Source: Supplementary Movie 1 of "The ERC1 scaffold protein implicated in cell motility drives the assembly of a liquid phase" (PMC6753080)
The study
The authors examine the structure of ERC1 (also called ELKS), a scaffold protein implicated in cell motility, and how it is distributed and exchanged in cultured cells. They use live confocal imaging, photobleaching, electron microscopy and deletion mutants.

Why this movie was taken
It is part of the basic description of tagged ERC1 in a motile cell, before the photobleaching and mutant experiments. A living MDA-MB-231 human breast cancer cell co-expresses mCherry-ERC1 (red, reports the ERC1 protein) and GPI-GFP (green, a membrane marker). The first and last frames show only a red signal on black, presumably mCherry-ERC1; whether green appears elsewhere in the file is not certain. For live imaging, the methods describe cells on fibronectin-coated glass at 37 °C. Confocal time lapse, 1 frame per min for 65 min; the file seems to repeat some frames. Single panel; no printed clock or scale bar in the frames seen.

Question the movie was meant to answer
Where in the cell is ERC1 found, and does its distribution change over time in relation to the cell's shape and movement?

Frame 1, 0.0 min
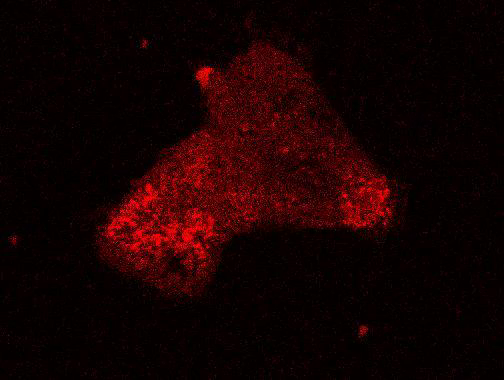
This MDA-MB-231 breast cancer cell carries two pools of ERC1: a diffuse, presumably cytosolic one throughout the body, and a concentrated one in patches near parts of its periphery. ERC1 is a long, largely coiled-coil scaffold. In other work on migrating cells, it assembles with liprin-α1 and LL5 proteins into plasma membrane-associated platforms near focal adhesions, where they promote protrusion and adhesion turnover; ERC1 also helps connect the cortex to microtubules and dock exocytic vesicles. Such platforms have no enclosing membrane, so they could grow or dissolve as subunits exchange with the cytosol. The movie asks whether they follow the cell's shape as it crawls on fibronectin.

The cell is now spread into three lobes, and mCherry-ERC1 is unevenly shared among them. The broadest lobe holds an irregular, clumpy network of patches, set back from its outer margin by a dimmer rim, which fits platforms in the lamella behind a thin leading edge. A second lobe has a smaller cluster near its tip, while the third is mostly diffuse apart from a compact accumulation at a small side projection, possibly a retracting remnant. The cell may therefore have two competing fronts, but one frame cannot show which lobes are advancing.

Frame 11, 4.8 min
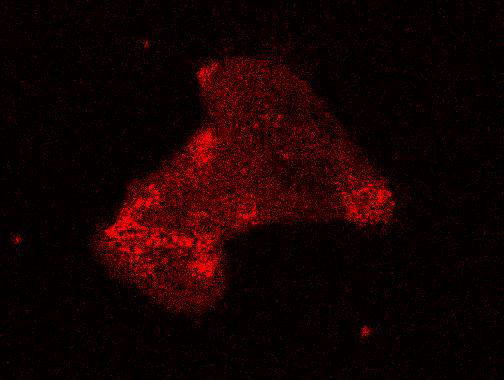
The cell is beginning to polarise: the broad lobe pushes its outer margin forward while the mostly diffuse lobe draws in its tip, making that lobe the likely rear. Faint wisps left beyond the withdrawing edge could be retraction fibres. The second ERC1-rich lobe keeps its cluster, but relative to the specks on the glass it is already drawing in slightly, losing roughly a sixth of its area while the cluster contracts. It is therefore not an equal competitor, although it has not been given up.

ERC1 is rearranging within minutes. In the broad lobe, the scattered network thins at the back and resolves into a band across the lobe, with a dense patch building farther forward along its inner side by about 3.4 min. The dim rim remains ahead of it, so the platforms follow the advance from behind rather than occupying the edge itself. Separately, ERC1 builds up along the flank at the base of this lobe, from about 3 min, with no clear protrusion there. Local assembly from the cytosolic pool probably explains this, although sliding or local thickening of the cell could contribute. The compact accumulation beside the withdrawing tip dims and spreads.

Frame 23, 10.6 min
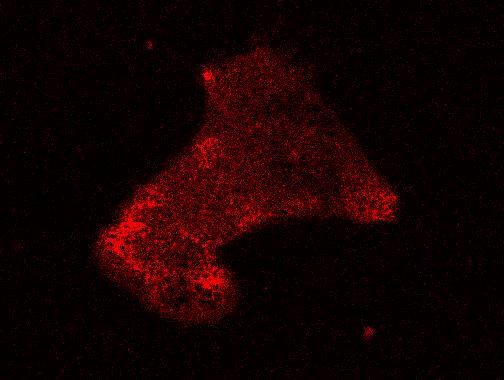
The advancing lobe is re-steering, and its ERC1 platforms are being rebuilt to match. The lobe bulges mainly toward its inner side, deepening the notch at its base, while the opposite corner barely moves. The transverse ERC1 band breaks up from about 6.7 min and is mostly gone by 10.6 min. ERC1 instead forms an arc parallel to the outer margin, and the inner dense patch shifts forward as the bulge grows, still behind a dim rim. Loss at the back with gain nearer the front suggests disassembly and reassembly through the cytosolic pool, though forward sliding of the inner patch remains possible. In photobleaching of other cells, ERC1 assemblies exchange with the cytoplasm with a half-time of about 40 s (PMC5773524), fast enough for this.

Elsewhere, the flank patch peaks at about 6 min and then dims, but it still stands out from the neighbouring body. The second lobe keeps a cluster tight against a more pointed tip, yet the cluster loses about a fifth of its brightness as the lobe goes on drawing in slowly. The presumed rear stops withdrawing: from about 8.7 min its edge turns ragged and extends slightly, without ERC1 enrichment there, so calling it the rear remains provisional. Its side accumulation shrinks to a compact spot.

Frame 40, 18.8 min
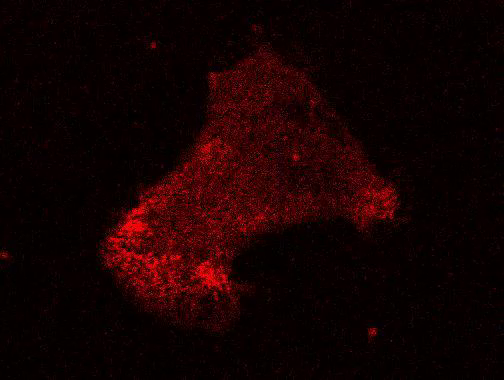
The broad lobe slows and reorganises instead of steering further. Its bulge creeps forward until about 14 min, then nearly stalls, while the adjoining notch partly fills and becomes rounder; from about 18 min the thin rim itself starts to dim. The inner ERC1 patch stays essentially in place as the dim zone ahead of it widens slightly, which weakens the idea that it slides with the edge. From about 15.9 min, ERC1 clumps fill the gap between this patch and the outer corner, making a new band across the lobe. Assembly from the cytosolic pool is the likely source. ERC1 along the concave margin fades after about 14.4 min, so these platforms turn over region by region.

The second lobe keeps a cluster, but it shrinks by about a third as the tip becomes jagged and wispy, and the tip edges back slightly. The ERC1-poor end narrows to a point, its side spot fades, and a small speck lies beyond it, possibly retraction residue; this strengthens its reading as the rear. The flank patch fades further without disappearing.

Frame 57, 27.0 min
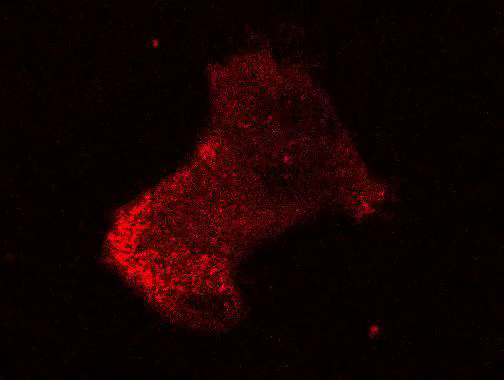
The broad lobe goes through a retraction and re-protrusion cycle. Its dim rim, already dimming, loses most of its signal by 23–24 min, until the visible margin lies close to the ERC1 band. A faint looped rim then appears from about 24.6 min on the notch side and fills out into a rounded bulge by 27.0 min. The rim probably withdrew or ruffled upward, although a very thin lamella dropping below detection could look similar.

The ERC1 band stays in place and becomes more continuous while the rim is absent, so its platforms do not need a visible protrusion ahead of them. As the rim regrows, the dense inner patch disperses and ERC1 concentrates along the outer corner, nearly at the edge, though that corner advances only slightly.

The second lobe is losing the competition: its cluster shrinks and fragments while its tip draws in, most sharply from about 24.6 to 27.0 min, so ERC1 loss and retraction go together here. ERC1 signal outside the front lobe falls by about a quarter over this interval while the front lobe's total holds or rises slightly. The cell is therefore probably shifting ERC1 toward its front, although the rest of the cell may also be leaving the focal plane. The persistent flank patch sharpens, while the ERC1-poor end becomes blunt and wispy.

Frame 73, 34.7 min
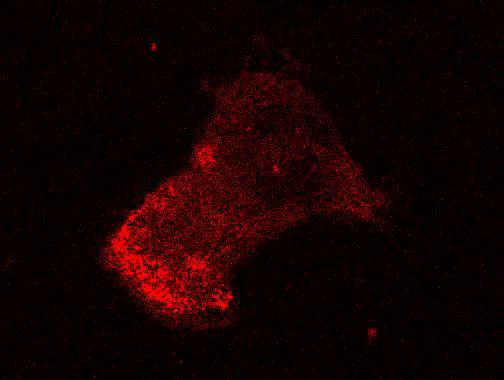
The cell consolidates its new protrusion by stocking it with ERC1. The rounded bulge had already formed by 27.0 min with an ERC1-poor patch inside; ERC1 clumps fill much of it by about 29–31 min and condense into a bright inner patch beside the notch, although the bulge hardly advances. A dim rim nevertheless stays ahead of the clumps throughout. Here protrusion came first and ERC1 followed within minutes, which suits a role in stabilising new lamella, though causation is untested. At the outer corner, the edge and its ERC1 draw back slightly together by about 31 min, and the thick ERC1 zone there narrows to a thin strip as the band strengthens toward the bulge.

The second lobe has lost its cluster by about 28 min, at the same time as its broad tip collapses to a smaller, mostly diffuse stub. Faint wisps still reach beyond the stub until about 34 min, so some thin membrane probably stays attached after the ERC1-rich part has gone. The flank patch stays bright, arguing against bleaching as the sole cause of its earlier fading.

The ERC1-poor end draws in mainly after about 31 min, leaving wisps that are probably retraction fibres. This strongly supports calling it the rear.

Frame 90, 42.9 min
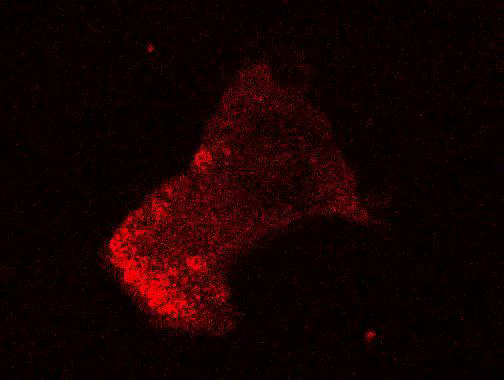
The cell further trims its second lobe while holding its front. The stub left after the lobe's earlier loss of ERC1 narrows abruptly, mainly between 38 and 40 min, leaving a thin tail and wisps that are probably retraction fibres. Because this lobe had been shrinking as its cluster faded, the late step looks like release of a weakly held remnant, perhaps by loss of adhesion, and is not a delayed first response to ERC1 loss. The ERC1-poor rear tapers to a point as its side corner draws in; its tip does not withdraw further, perhaps because it is still attached.

Along the notch side, the bulge's dim rim goes through another cycle: from about 36 min it thins to a faint arc around a dark pocket, nearly vanishes by about 41 min, and fills out again by 42.9 min. This is probably a retracting or ruffling lamella that then re-extends; elsewhere the front barely advances. The ERC1 patch beside the notch fades from about 38 min, while the outer-margin band becomes denser and thicker toward the bulge, suggesting local disassembly and reassembly. By contrast, the small patch behind the band and the flank patch stay in place, so some platforms outlast their neighbours even if their subunits are exchanging.

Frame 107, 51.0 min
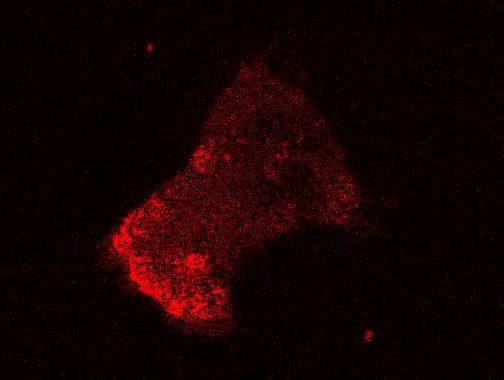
The cell draws back part of its front while redistributing ERC1 within it. Between about 43 and 48 min the outer margin retreats by about 5% of the cell's length, and its thick ERC1 band moves inward with it and thins into a strip following the edge. A dense band therefore does not by itself keep the edge from retracting. Meanwhile ERC1 clumps extend into the bulge and reoccupy its notch side, mainly from about 47 min, where the earlier patch had faded. The bulge hardly advances, so this region gains ERC1 without clear protrusion, probably by reassembly from the cytosolic pool. The small patch behind the band persists and broadens somewhat.

At the outer corner, a dim fringe appears ahead of the band from about 45.7 min and remains through 51.0 min, while the band itself stays put or slips slightly inward. This suggests a thin new protrusion that has not yet acquired ERC1 platforms.

The flank patch becomes looser and fainter. The second lobe loses its thin tail and becomes a blunt stub with wisps, without collapsing further. The ERC1-poor rear grows spiky and draws in only slightly, consistent with lingering adhesion.

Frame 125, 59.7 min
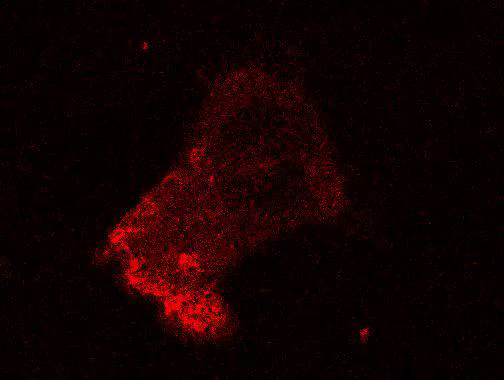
The cell now concentrates its ERC1 platforms in the bulge while trimming them along the rest of the front. Clumps fill the bulge from about 55–57 min and occupy most of its formerly dim rim by 59.7 min. The bulge itself advances only modestly, becoming a rounded knob as the neighbouring margin draws in, so protrusion again precedes ERC1 filling. Over the last few minutes the outer-margin band thins and breaks up. Assembly and disassembly through the cytosolic pool probably explain this, although the knob may also be thicker.

At the outer corner, the fringe never fills with ERC1: it spreads until about 55 min, then draws back to a wisp by 58.7 min while the band behind it weakens, before a faint new fringe forms at 59.7 min. New protrusion therefore does not always gain platforms, and this one did not last. The small patch behind the band becomes more compact, and the flank patch shrinks.

The second lobe draws in modestly, and the ERC1-poor rear blunts and retreats slightly, leaving probable retraction fibres. From about 58 min the whole cell dims within a few frames, too abruptly for steady bleaching alone and probably through a change of focus, so brightness losses at the very end are unsafe. The darker zone in the body, possibly the nucleus, becomes more conspicuous, though it was faintly visible from the first minutes.

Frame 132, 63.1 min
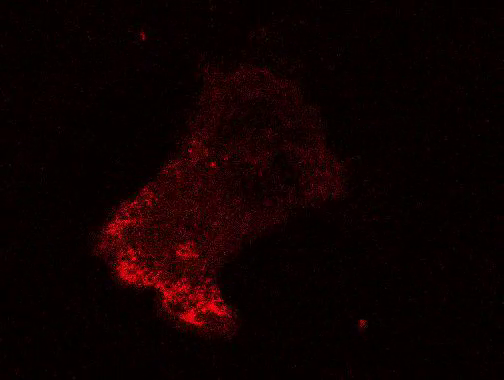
The cell is creeping toward its ERC1-rich front: the bulge extends modestly while the ERC1-poor rear withdraws by a similar amount. This motion shows only against two outlying specks, assumed fixed to the glass, because the whole field drifts.

As the bulge extends, a dim rim reopens ahead of its ERC1, mainly by about 62 min. The clumps behind it separate, then form an uneven arc near the front by 63.1 min. Edge protrusion has probably outrun platform assembly again, with scaffold rebuilding behind new membrane, though thickness changes could contribute. The outer-margin band gathers into a denser patch instead of continuing to break up, while the new outer-corner fringe rounds without clear ERC1 filling.

The small patch behind the band loosens only at the end, and the flank patch fragments. Front, body and the specks on the glass all dim together here, so a focus or detection change probably explains much of the fading; only changes in pattern are safe to read. Faint wisps beyond the rear are probably retraction fibres. ERC1 therefore remains polarised toward the front while individual platforms reorganise within minutes.

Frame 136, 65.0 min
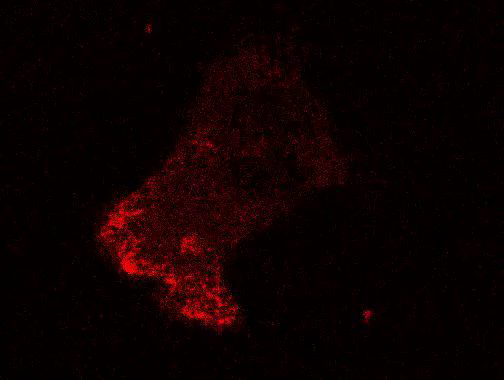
The cell catches its ERC1 scaffold up with its newest front membrane. Once field drift is discounted, the bulge barely advances, but ERC1 moves into most of its dim rim by 65.0 min and concentrates in clumps close to the tip, while clumps behind them thin. At the outer corner, the edge pushes outward slightly and ERC1 fills much of the fringe, mainly from 64 min. This is the fringe that formed at about 59.7 min, so platforms reached it within about 5 min. Reassembly from the cytosolic pool probably explains both changes, though local thickening could contribute.

The dense outer-margin patch compacts, the small patch behind it persists, and the flank patch loses a bright spot. The ERC1-poor rear stops withdrawing and becomes ragged.

Over 65 min the front lobe's share of the cell's ERC1 signal rises from about half to more than three quarters, because the rest of the cell loses signal while the front lobe roughly keeps its total until the late general dimming. ERC1 usually trails new protrusions by minutes, while individual platforms persist or dissolve independently. The movie shows this association, not that ERC1 drives movement.

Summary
ERC1 is a coiled-coil scaffold. In other work it joins liprin-α1 and LL5 proteins in membrane-associated platforms near adhesions at the front of migrating cells (PMC5034239). Here mCherry-ERC1 forms a diffuse, presumably cytosolic pool and dense peripheral patches, probably such platforms, that are remodelled within minutes.

At 0 min the cell has three lobes, two of them rich in ERC1. The broad lobe advances mainly until about 14 min, with its platforms rebuilt behind a dim rim. The rim fades by 23–24 min and regrows as a bulge by 27 min, much of which ERC1 fills by 29–31 min. The second lobe shrinks from the start as its cluster fades; cluster and broad tip go together at about 25–28 min, and the remaining stub narrows at 38–40 min. The ERC1-poor end, the likely rear, withdraws intermittently. The outer margin draws back at 43–48 min, and the bulge extends modestly at 55–63 min while ERC1 fills it and then its newest rim. Local assembly and disassembly through the cytosolic pool is the likely mechanism: in the study's photobleaching movie of another MDA-MB-231 cell, a bleached GFP-ERC1 patch regains roughly 45% of its signal in two minutes.

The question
The movie answers this largely for location and partly for movement. ERC1 is diffuse through the body and concentrated near the edge of the broad front lobe, early on in the second lobe, and in a smaller flank patch (0, 18.8 and 34.7 min). Its distribution clearly changes: the second lobe's cluster is present at 18.8 min and gone by 34.7 min, and by about 57 min the front lobe's share of the signal has risen from half to about three quarters. The front lobe's total hardly changes while the rest loses about 60%. Uniform bleaching would not do this, although the rest of the cell may also have moved out of focus.

The link to movement is looser. ERC1 marks the front throughout, but it also accumulates where the edge is stalled, and a dense band moves inward with the retreating outer margin. Earlier work reports that such platforms disappear when protrusion halts (cited in PMC5034239); here they can outlast a pause. One cell cannot show causation. With no membrane signal visible, thin lamellae may be missed. After about 57 min the whole image dims, probably through a focus change, so late brightness losses are unsafe.

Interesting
1. New protrusions often form before ERC1 fills them: within minutes in the bulge (27–31 min) and about 5 min at the outer corner (59.7–65 min). The first corner fringe stayed ERC1-poor and drew back (45.7–58.7 min), as did the ERC1-poor rim before 24 min, so ERC1 may stabilise new lamella. The bulge's own dim rim lasted much longer, which weakens this. I am moderately confident of the order. TIRF imaging with membrane and paxillin markers would test it, as would ERC1 depletion with measurements of protrusion lifetime.

2. The second lobe loses ERC1 and area in parallel, with no clear lead for either. Platform loss might weaken a competing front, retraction might dismantle the platforms, or both might follow a drop in Rac activity. The parallel loss is fairly sure in this one cell; the cause is not. Many cells should be tracked with a Rac sensor, and ERC1 should be removed or recruited locally with light.

3. A flank patch appears at about 3 min without obvious protrusion and persists, weakening, for most of an hour while front patches come and go. It could be an adhesion- or microtubule-anchored platform with slower exchange, though a thicker fold is possible. Confidence is low to moderate. Photobleaching of flank and front patches, with adhesion and microtubule markers, would compare them.

